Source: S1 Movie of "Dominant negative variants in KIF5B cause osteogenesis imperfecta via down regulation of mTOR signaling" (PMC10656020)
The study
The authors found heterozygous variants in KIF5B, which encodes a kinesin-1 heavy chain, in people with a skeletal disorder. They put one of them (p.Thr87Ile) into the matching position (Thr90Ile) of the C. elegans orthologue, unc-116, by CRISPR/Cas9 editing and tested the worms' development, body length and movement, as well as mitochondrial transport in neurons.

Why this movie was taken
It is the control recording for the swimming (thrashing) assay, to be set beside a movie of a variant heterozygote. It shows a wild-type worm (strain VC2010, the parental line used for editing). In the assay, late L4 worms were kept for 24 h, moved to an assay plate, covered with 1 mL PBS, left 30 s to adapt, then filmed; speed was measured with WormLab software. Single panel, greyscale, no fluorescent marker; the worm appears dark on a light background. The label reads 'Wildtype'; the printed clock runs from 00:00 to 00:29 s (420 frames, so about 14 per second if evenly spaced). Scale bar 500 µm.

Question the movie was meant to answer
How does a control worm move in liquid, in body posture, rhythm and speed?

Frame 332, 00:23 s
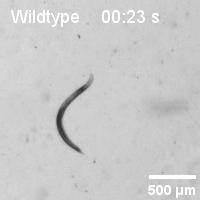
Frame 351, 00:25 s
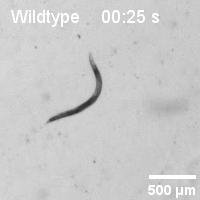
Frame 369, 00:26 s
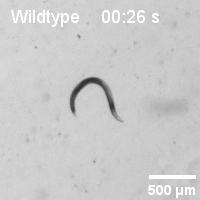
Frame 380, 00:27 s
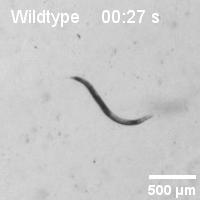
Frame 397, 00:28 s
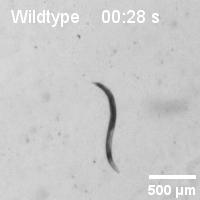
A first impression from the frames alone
One omega-like coil in forward swimming, without a reversal or wave reset. Seen in frames: one turn-side bend is held and deepened to nearly 290 degrees, the cycle lasts about 0.9 s instead of 0.6, progress drops to about 0.1 mm/s, then the coil reopens tailward and swimming resumes. Established: in crawling worms, omega turns often follow reversals. Inference: the coil may be the extreme of the same graded steering command rather than a separate program, because it is on the already deeper side and lies on the depth-duration trend. A single event cannot decide this. It matters for the assay because the variant worm in the companion recording coils for seconds: the variant could be failing to end a normal manoeuvre rather than making a new posture.

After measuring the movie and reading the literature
A swimming worm curls without backing up
Once in 52 turn-side bends, a normal swimming worm flexed its nose to the same side a second time and curled nearly into a ring without backing up first, and its rhythm came out at least half a beat late.

What cannot be settled comes first: this is one coil in one wild-type worm, with no second wild-type swimming movie and no neural recording. Cause and generality are untested.

The event is real. The worm swims forward for 30 s and curves steadily to one side, because its bends on that side are deeper (median 133° against 100°). In 1 of 52 turn-side bends, at frames 358-370, the bend deepens to 284°, nearly closing a ring, then opens from the head backwards. There is no reversal. The cycle lasts 0.92 s instead of 0.55 s, and progress falls briefly to 0.05-0.11 mm/s.

The interpretation holds in part. Over the other 51 cycles, deeper bends last longer and turn the worm further, which supports graded steering. The coil's 41° turn fits the straight line, though a curved fit predicts 29°. Its timing does not fit: 10.05 frames expected (10.9 from a curved fit), 12.8 seen. Fits made on shallow bends predict ordinary deep bends to 0.2 frames on average, with a slight upward drift, and miss the coil by 2.4-3.2. The wave keeps its direction, but the rhythm emerges 0.5-0.8 of a cycle late depending on the baseline; with a six-beat baseline the coil slips 0.65, and no other cycle more than 0.22.

A possible reason is visible. At 362-364 the nose begins to straighten, at 366 it flexes again to the same side, and the opposite swing comes only at 369. I infer a delayed head switch. Against this, the second flexion is limited to the nose, vanishes in one of four ways of measuring head angle, and has weaker lookalikes near frames 30 and 37 (head under the label) and 419.

In the variant movie (one worm), 2 of 3 coil bouts follow backward waves, like reversal-omega sequences; 1 of 3 begins in forward swimming and lasts over 2 s. A nose re-flexion is seen in that one, weakly, but also in one of the others, so it does not mark forward coils. 'The variant fails to end this manoeuvre' could apply to at most 1 of 3.

The paper plots thrashing rate and body length only (Fig 2, S3 Fig). Nearest is PMC5030097, where crawling coils are discrete head-curvature pulses; nested head-casts, delayed switching after head-muscle inhibition and curling in liquid are also published. What remains is a timed description of one forward-entered swimming coil: a new case of a known kind. Next step: many worms at 60 frames/s or more.

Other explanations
1. Extreme of one graded steering command with a steep or threshold end (about 30%; the first reader's idea). For: side, deep neighbours, linear fit of turn angle, slight upward drift of deep bends. Against: timing far off linear and quadratic fits, the 68° depth gap, the delay.
2. Ordinary omega program, nose re-flexion incidental (about 17%). For: an outlier in depth; crawling omega bends form a separate peak (PMC5030097); re-flexion also seen in a variant coil that followed backward waves. Against: no reversal before it, and it arises in a turning bout.
3. Physical cause: plate contact, roll out of plane (about 7%). For: one event, third dimension unseen. Against: constant length, no visible contact, normal waves before and after.
4. Tracking, label or splice artefact (about 1%) for the coil: seen in raw frames, head clear of the label, no repeated frames.

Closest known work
Nearest: PMC5030097 (opened): crawling coils are a body wave plus a head-curvature pulse; large ventral bends form a peaked excess over ordinary bends; turns last 6-7 s. Same: a deep bend standing apart and travelling tailward. Left as new: swimming, forward entry inside a steering bout, under 1 s, a measured delay.
PMC7014571 (opened): head-casts, same-side head flexions nested in the crawling bend, ending before mid-body and suggested not to lengthen the cycle. Differs: here the bend spreads and the cycle lengthens.
PMC8560089 (opened): head muscles inhibited early in a bend straighten briefly, then continue the bend, with a phase delay. Similar kinematics, but induced by light.
PMC4102393 (opened): curling and asymmetry are already scored in swimming worms, so coiling in liquid is known.
PMC3391229 (opened): deep crawling turns as changed curvature-wave parameters; it cites earlier reports of omega turns changing swimming direction, so omega turns in liquid are not new.
PMC11057871 (opened): mechanics of omega and delta turns; nothing on this.
PMC12324552 (opened): no match for the words searched.

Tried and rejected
'Lies on the depth-duration trend': rejected for linear and quadratic fits, with an extrapolation control.
'No wave reset': direction kept, timing not; delay 0.5-0.8 cycle depending on baseline.
Variant coils as the same manoeuvre not ended: 2 of 3 follow backward waves, so at most 1 of 3. All 3 bend to the same side relative to the head, which argues against random sides in this worm; body side unknown.
Nose re-flexion as unique to the coil: weakened. Other extra nose troughs occur near frames 30 and 37 (head under the printed label) and 419 (end of file, 5-12°).
Re-flexion as a mark of forward coils: not supported, seen also at S2 frame 267. Tip noise there is about 0.7, so troughs of about 2 are weak.
Detecting clock changes by pixels failed; 14 frames/s rests on the printed clock and frame count.

